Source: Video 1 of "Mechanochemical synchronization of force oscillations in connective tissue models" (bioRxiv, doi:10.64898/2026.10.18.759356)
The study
The authors embed multicellular spheroids of fibroblasts in 3D collagen gels, film them for about a day, and calculate the forces the spheroids exert from the displacement of beads in the gel. They also test how the surrounding matrix, drugs and gene loss affect these forces.

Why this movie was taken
It is part of the basic description of an untreated spheroid. One spheroid, made from 4000 primary human cancer-associated fibroblasts from a luminal B breast tumour, sits in a 1.2 mg/ml collagen I gel. Single brightfield panel, focused on the equatorial plane of the spheroid; there is no fluorescent marker. The small dark particles throughout the gel are 4 µm beads, added to trace matrix deformation. Images were taken every 2 min for 24 h according to the legend, but the clock and the number of distinct frames suggest about 4 min between different images in this file. The printed clock (h:min:s) runs from 0:00:00 to 23:56:00. Scale bar 300 µm.

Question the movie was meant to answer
How do the spheroid and the surrounding bead-filled gel behave over the first day after embedding, and how does any movement vary over time?

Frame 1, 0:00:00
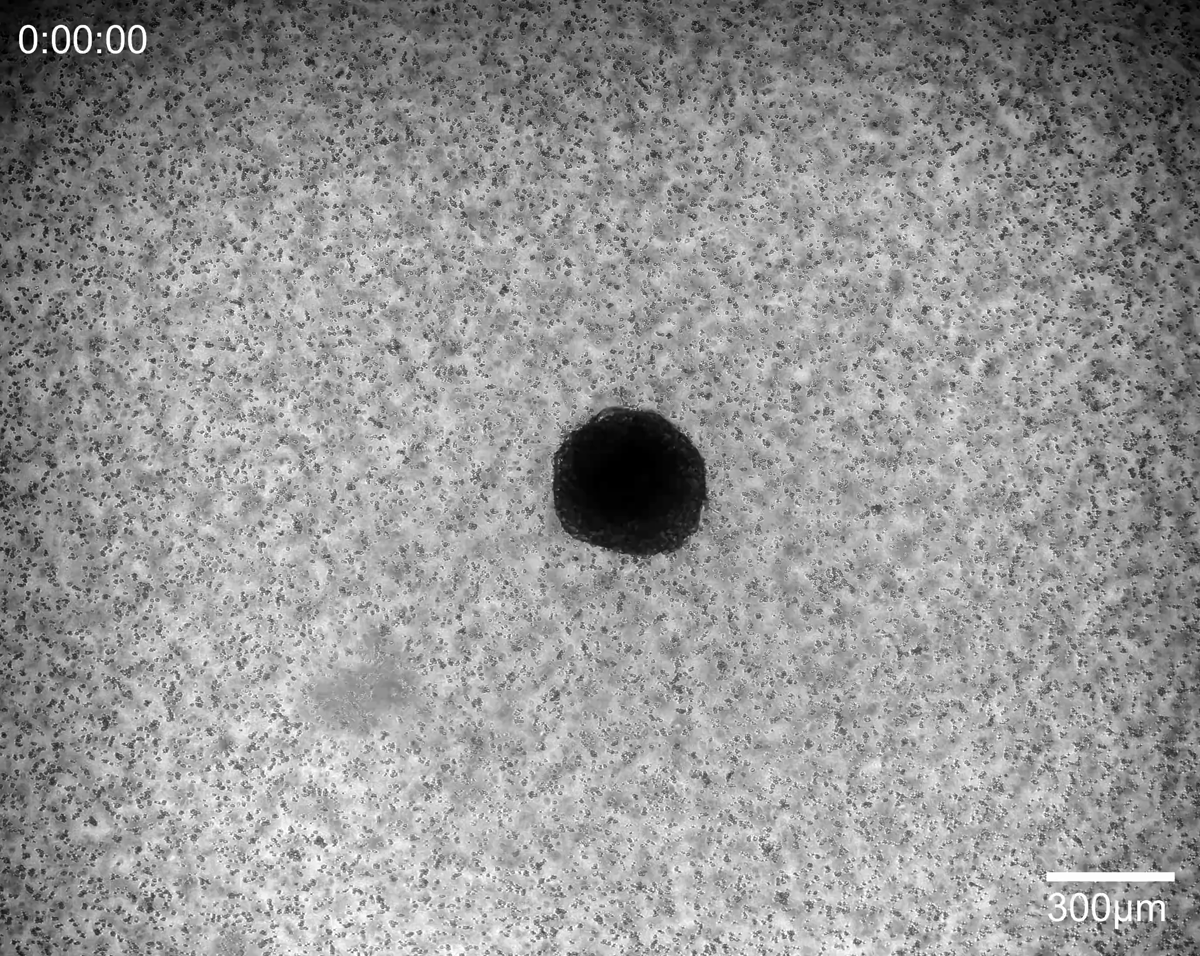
The system is a ball of about 4000 cancer-associated fibroblasts held in a soft collagen I network. These cells are activated stromal fibroblasts, which in tumours deposit, pull on and align matrix. In other work, such cells grip collagen fibrils through integrins, mainly of the β1 family. They extend actin-rich protrusions and shorten them with myosin II, so tension generated by actomyosin passes through adhesions into the fibres. Because collagen fibres stiffen and align when stretched, the pull of many cells at one surface can reach far into the gel. The beads are trapped in the network and move with it, so their displacement will report when the spheroid pulls, how far the pull spreads, and whether it is steady or varies.

At the start, the spheroid is compact and cohesive, about 350 µm across, and too thick and dense to pass light at its core. Its outline is nearly round and smooth, individual rim cells are just discernible, and no protrusions or invading strands reach into the collagen. Beads lie all around it with no obvious radial alignment or crowding at the border, so the gel shows no sign of having been remodelled yet. A single frame cannot exclude tension already present; this one serves as the reference state.

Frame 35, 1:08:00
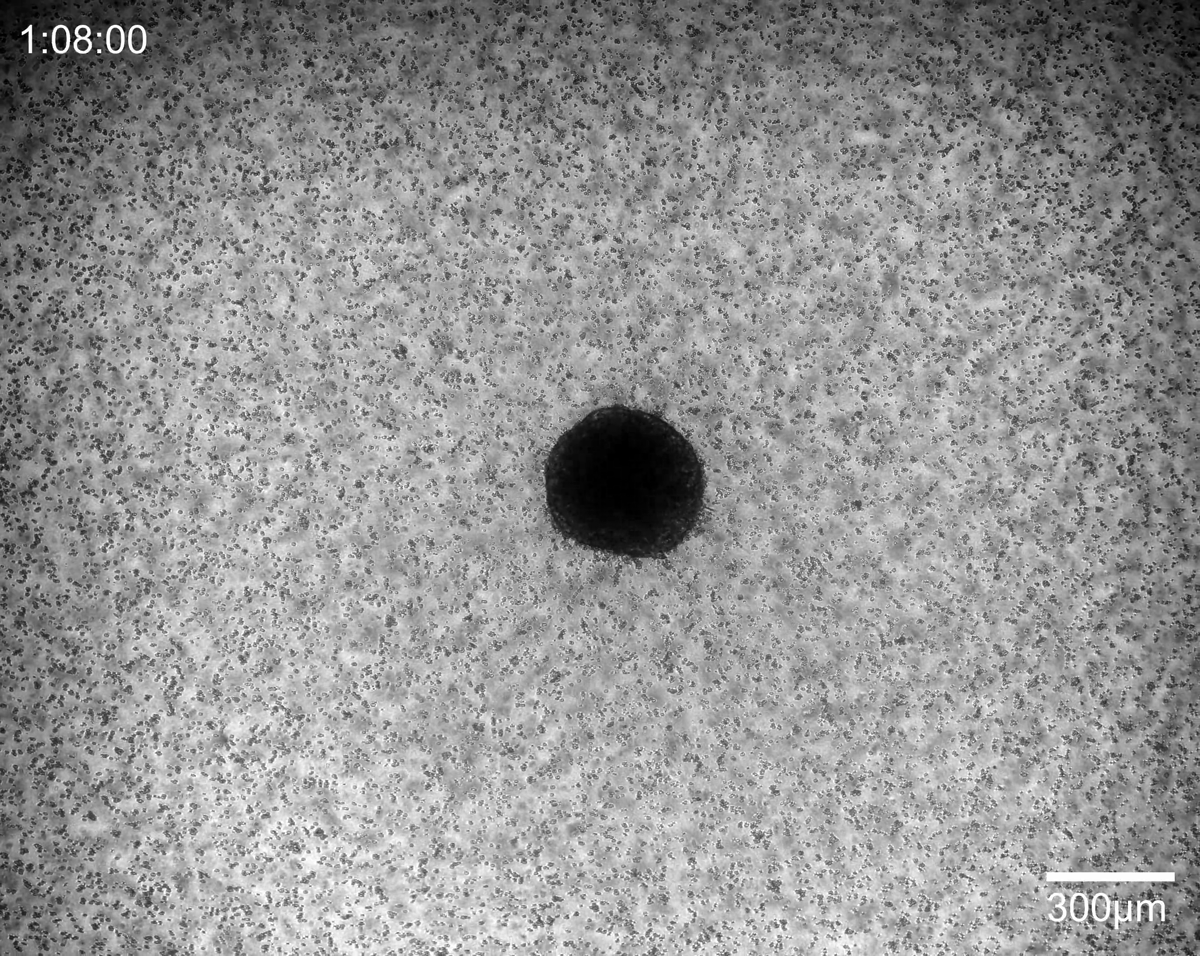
The rim fibroblasts have engaged the collagen and are already pulling strongly. Beads on every side converge on the spheroid within the first hour: those 170–320 µm from the rim come in by roughly 40 µm, and those 500–750 µm away still by about 20–25 µm. The inflow shrinks with distance, which points to traction from the spheroid rather than stage drift. Short, hair-like projections stand out from the border by about half an hour, clearest on one flank, and by 1:08 similar bristles fringe more of the circumference. They are probably thin actin-rich protrusions gripping fibrils through integrins, although bundled collagen or beads at the rim could look similar.

The pull is not perfectly steady. At 0:16 and 1:00 the beads step outward by about 1 µm on all sides within one 4-minute image and are then drawn in again, as if the cells briefly eased their grip together.

The spheroid has not compacted. It has become wider by roughly 10–15 µm and rounder as flatter parts of its edge filled out. Rim cells spreading onto the matrix, or being drawn outward as they pull, explain this better than proliferation, which is too slow. No cell has left it.

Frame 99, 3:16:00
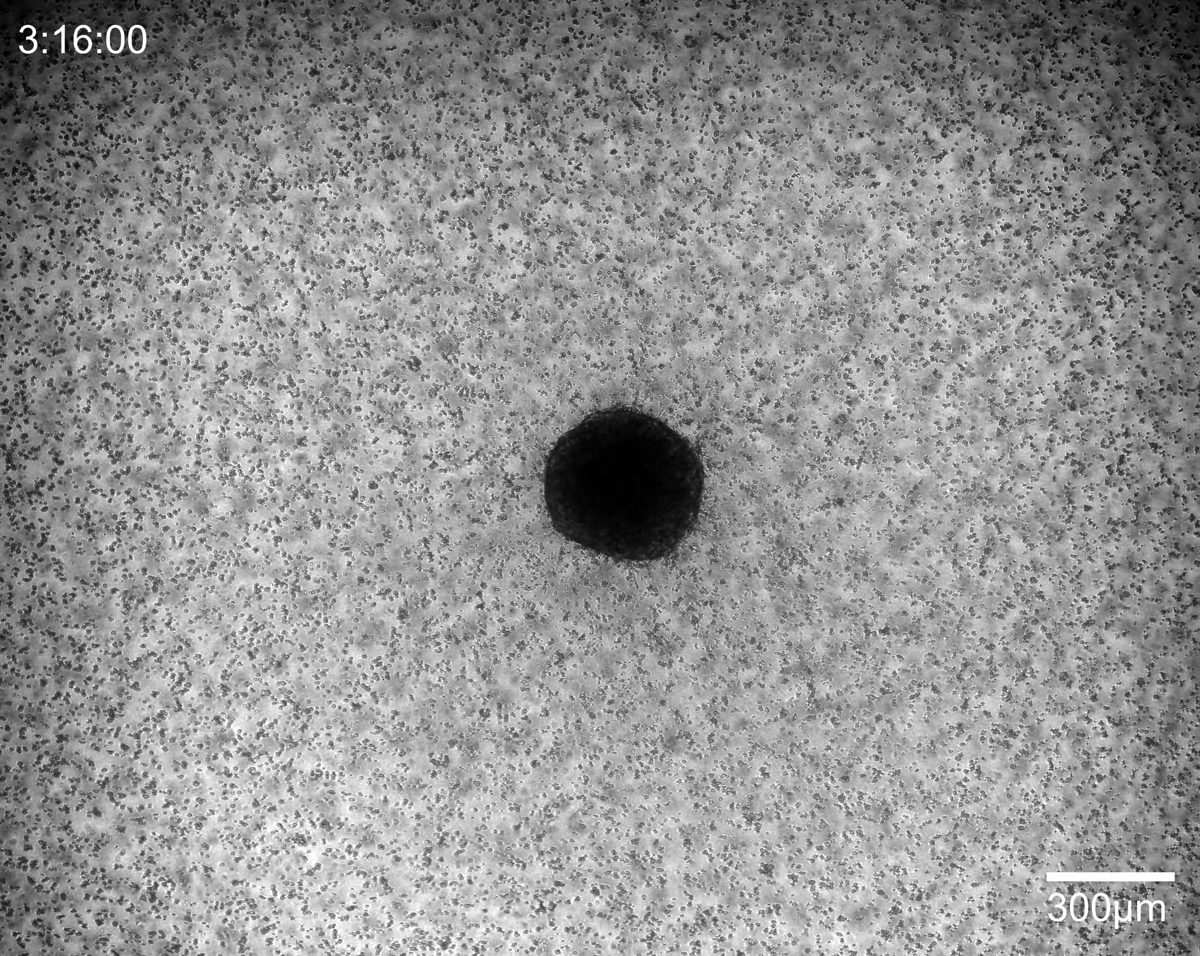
The spheroid keeps contracting the gel, more slowly than in the first hour, and its pull is interrupted by brief releases. Beads 170–320 µm from the rim come in by roughly another 40 µm from all sides, so this is convergence rather than stage drift; the rate has fallen from about 35 to 17 µm/h. At 1:36, 2:36 and 3:00, and barely at 2:04, the whole surrounding gel steps outward by about 1–1.5 µm within one image and is then pulled in again, fastest just after the step. Cells all round the rim must lose part of their traction at nearly the same time, then rebuild it.

The spheroid keeps a width of about 365–370 µm while the gel comes in, so the matrix, not the cell mass, is being compacted. The likely mechanism is that rim fibroblasts anchor protrusions in collagen, shorten them with myosin II and renew their grip. Beads and denser material build up as a darker zone next to the border, with faint radial streaks that probably mark aligning fibrils or thin protrusions. The border becomes slightly more angular, suggesting uneven tension. No cells visibly invade, so large-scale pulling precedes any obvious migration into the gel.

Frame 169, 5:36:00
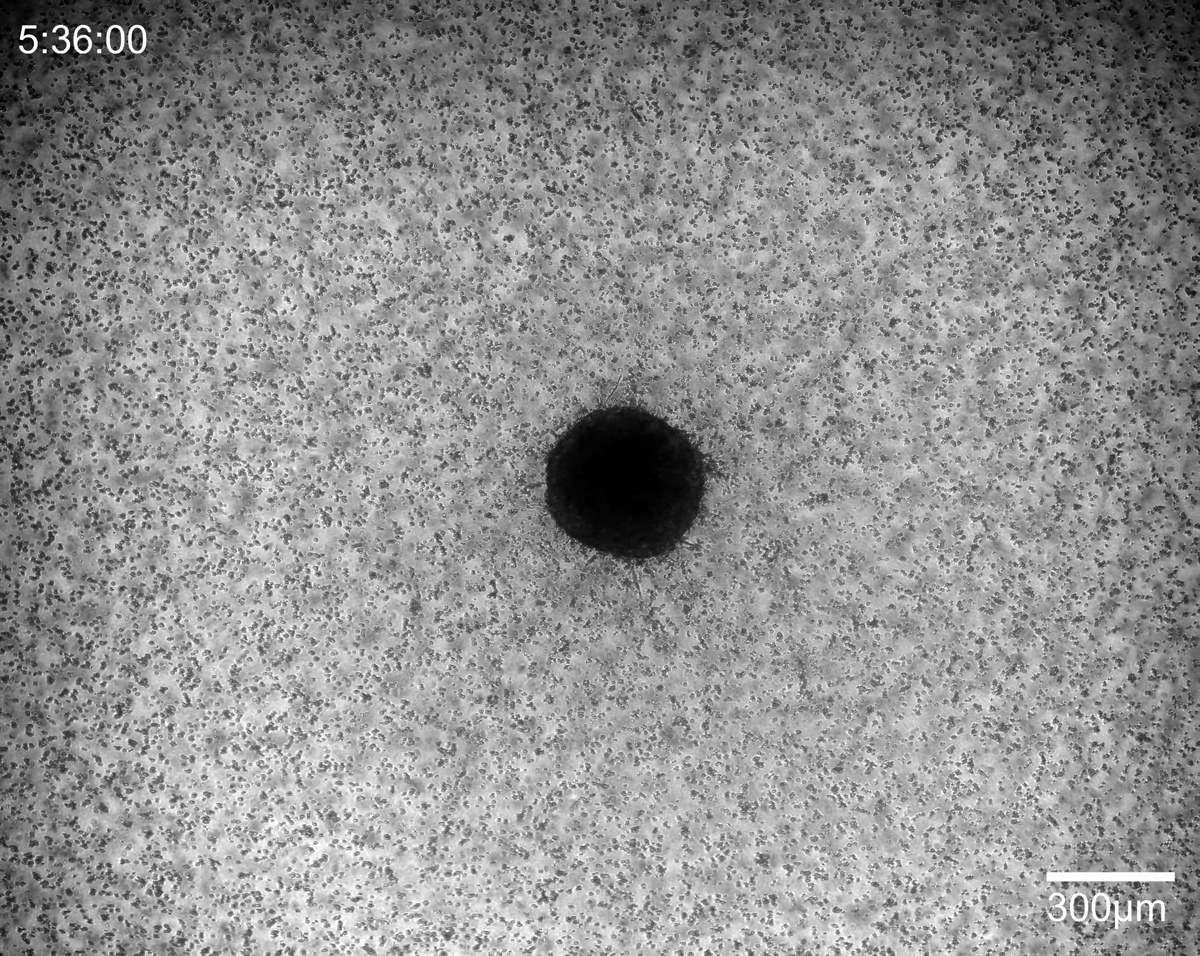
The spheroid's contraction has become a clear rhythm, while its rim fibroblasts send distinct protrusions into the collagen. At 3:24, 3:56, 4:24, 4:52 and 5:16 the gel springs outward on all sides within one image and is then drawn in again over the next 24–32 minutes. These releases grow from about 1 µm to as much as 3 µm, so more of the cells probably relax together, or the stretched collagen stores more elastic recoil. The net movement is still inward, about 30 µm since 3:16, at a falling rate of about 14 µm/h.

From about 4:20, thin, straight processes become clear, and by 5:36 several stand out from different sides of the rim, the longest roughly 70–90 µm. They point nearly radially, probably because pulling has aligned fibrils into tracks that offer stiff anchorage. They are probably actin-rich extensions of spindle-shaped fibroblasts, although bundled fibres may add to the streaks. No cell body has clearly left, so this is the start of invasion at most. The spheroid stays about 365–370 µm wide, and its lower angular corner has rounded off, suggesting that local differences in tension or spreading have evened out.

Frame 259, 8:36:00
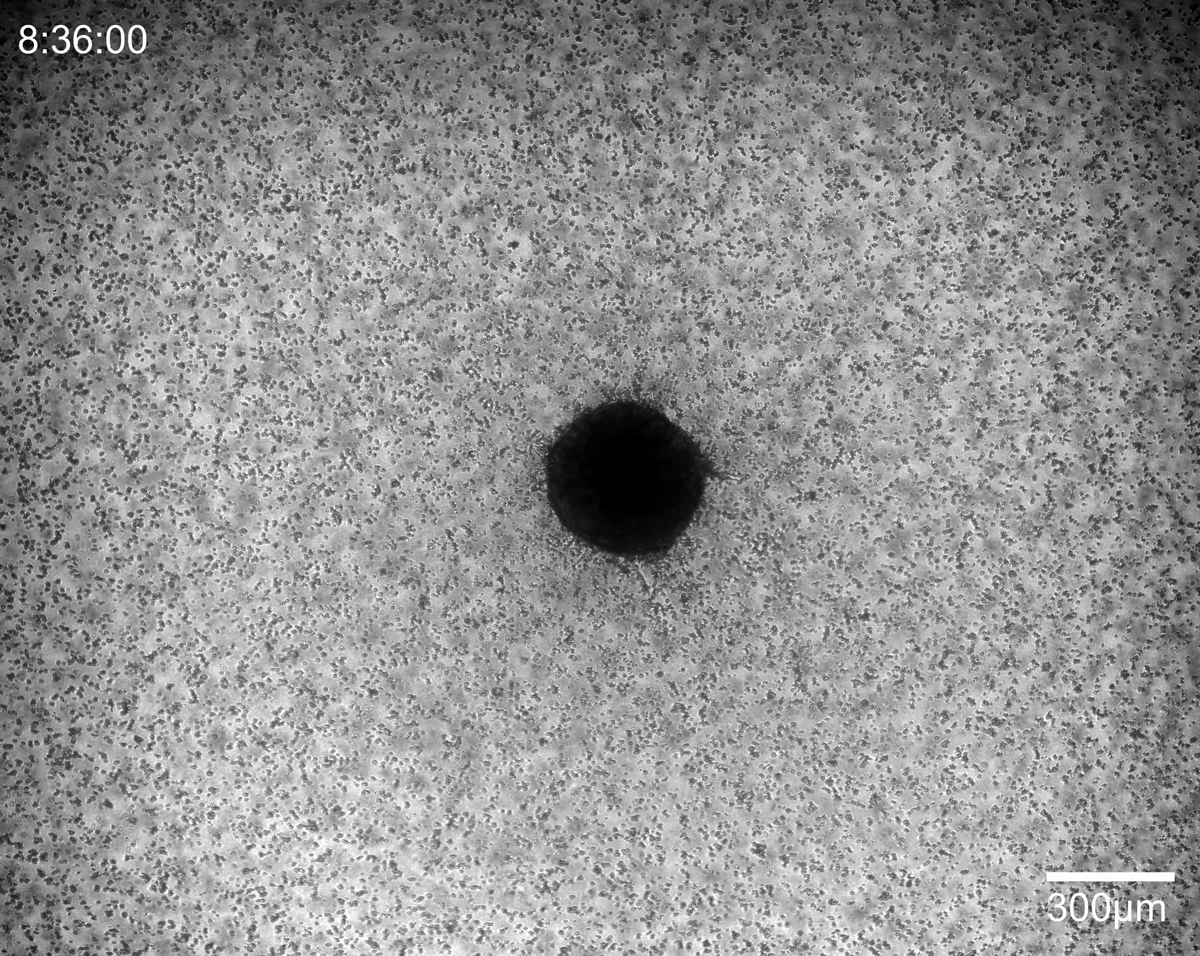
The fibroblasts keep reeling in collagen in regular cycles of slow pulling and sudden release. Seven times in these three hours, every 24–28 minutes, the gel springs back by about 2–3 µm on all sides within one or two images; the cells then pull it in again, fastest straight after the release. The recoil is almost as large 750 µm from the rim as beside it, and the rim itself moves outward by about 1 µm, so thousands of cells appear to ease their traction nearly together. In other work, spheroids of luminal B breast cancer cells in collagen twitch collectively in a similar way (PMC7192581). What synchronises the cells is not visible here.

Net movement remains inward, by roughly 20–25 µm, against a spheroid that is only slightly wider (about 370 µm). Beads form a denser halo, most obvious below it.

Protrusions turn over rather than simply lengthening. The thin upper processes fade early, whereas the lower one persists and becomes forked; retraction, defocus or masking by beads could explain the fading. On one flank, a dark clump is drawn up to the border, which becomes pointed there beside a flattened facet, probably a local site of strong traction. No cell has clearly detached.

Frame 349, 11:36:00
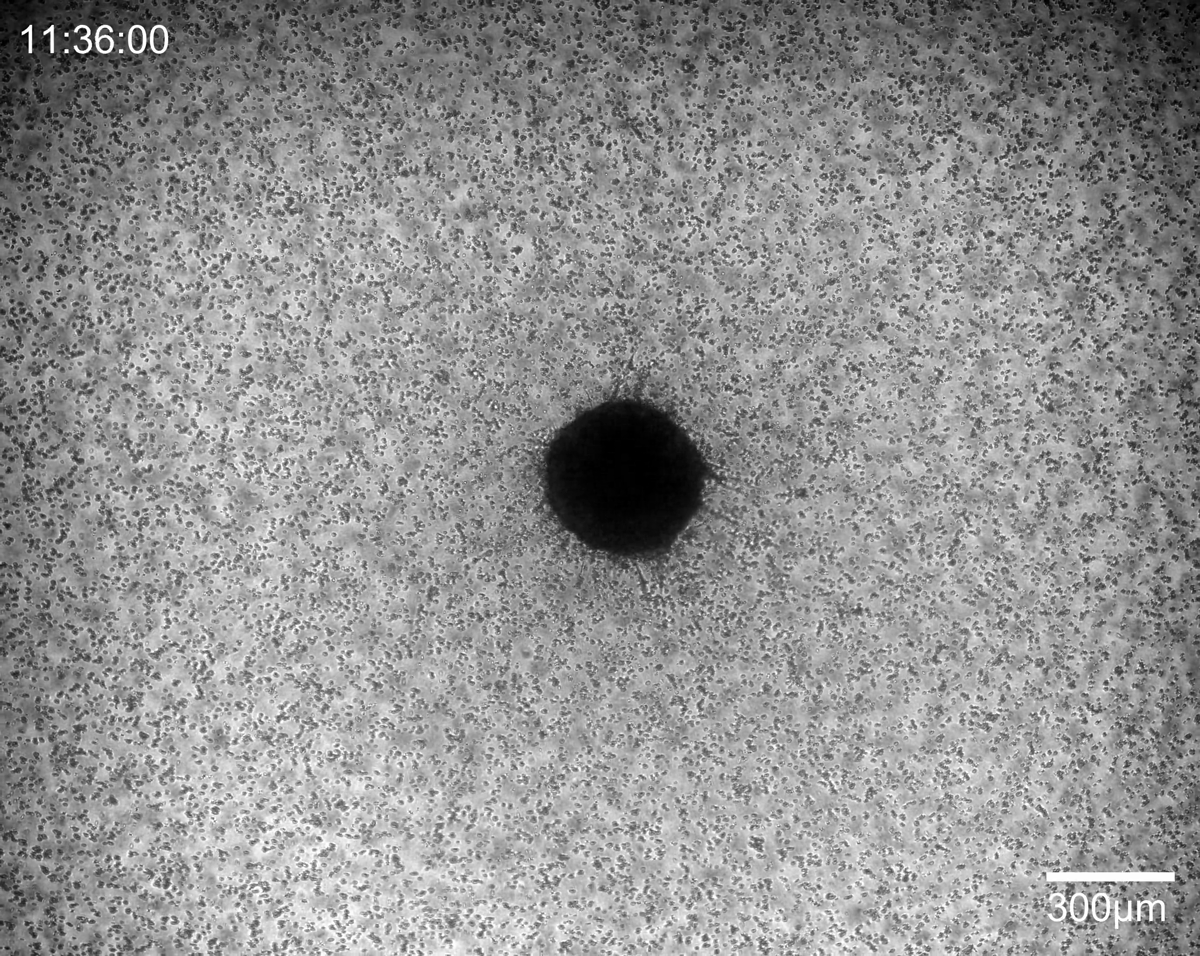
The spheroid's contractile rhythm slows, and so does its net pull. Only five releases occur, at 8:52, 9:24, 10:04, 10:44 and 11:20, with 32–40 minutes between them instead of about 26. Each is still strong: the gel springs out by about 3 µm on all sides, followed by rapid re-pulling that fades to a slow creep. Net inward movement falls to roughly 15 µm over the three hours, about 5 µm/h, the slowest of the day so far. Cells may take longer to rebuild the tension that precedes a release, or compacted, stretched collagen may resist further shortening. Bead movement shows deformation, so a slower approach need not mean less force.

Thin radial processes re-form above the spheroid and become clearer on its lower flanks, some reaching about 70–100 µm, while the lower process persists. Fibroblasts are probably extending along aligned fibrils, although bundled collagen may contribute. The flattened facet rounds out, suggesting that local tension has evened out, while the pointed traction site beside it remains. The body stays near 370 µm wide, and no cell has clearly detached.

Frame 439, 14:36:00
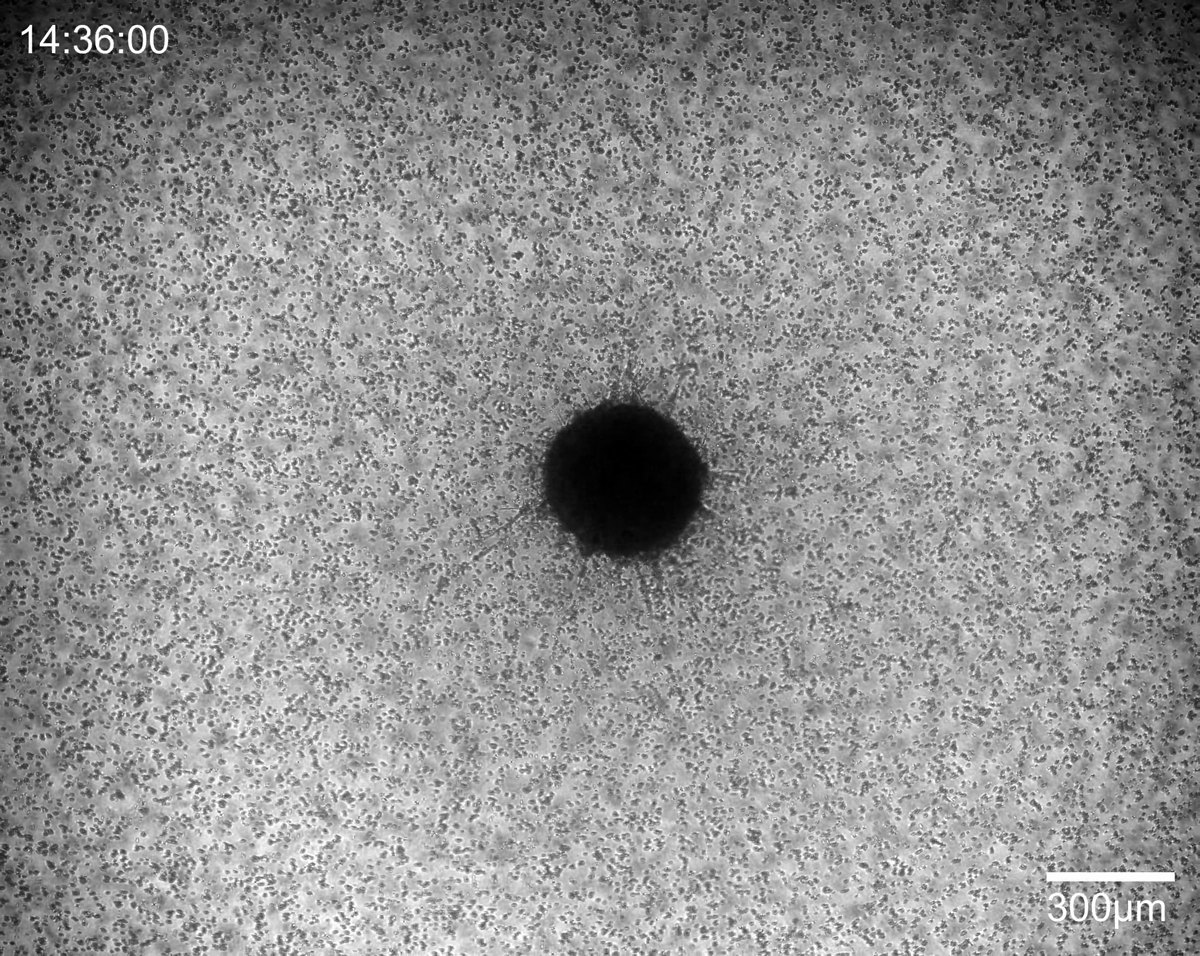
The spheroid's pulsing quickens again while its rim fibroblasts reach farther into the collagen. Seven releases, mostly 24–28 minutes apart, push the gel out by about 2.5–3 µm each, and net inward movement rises slightly to about 7 µm/h. Contraction is therefore not dying away: cells keep winding in matrix between releases. It is uneven around the spheroid, about 12 µm above and to the left over three hours but 20–25 µm directly above, to the left and at the lower left, so local traction or matrix compliance probably differs.

On the lower-left flank, a faint radial streak becomes a continuous line from about 12:36 onward and spans 200 µm or more by 14:36, about twice the length of earlier processes. It is probably a fibroblast protrusion following a stretched fibre bundle; one cell need not span the whole length, since aligned collagen could make up its outer part.

On the upper-right shoulder, a broad-based spike emerges between about 13:36 and 14:08, then appears thinner and longer, near 100 µm. A cell may be pushing its body into the process, but none clearly detaches. A small bulge on the lower rim could be another cell starting outward. The spheroid stays about 370 µm wide.

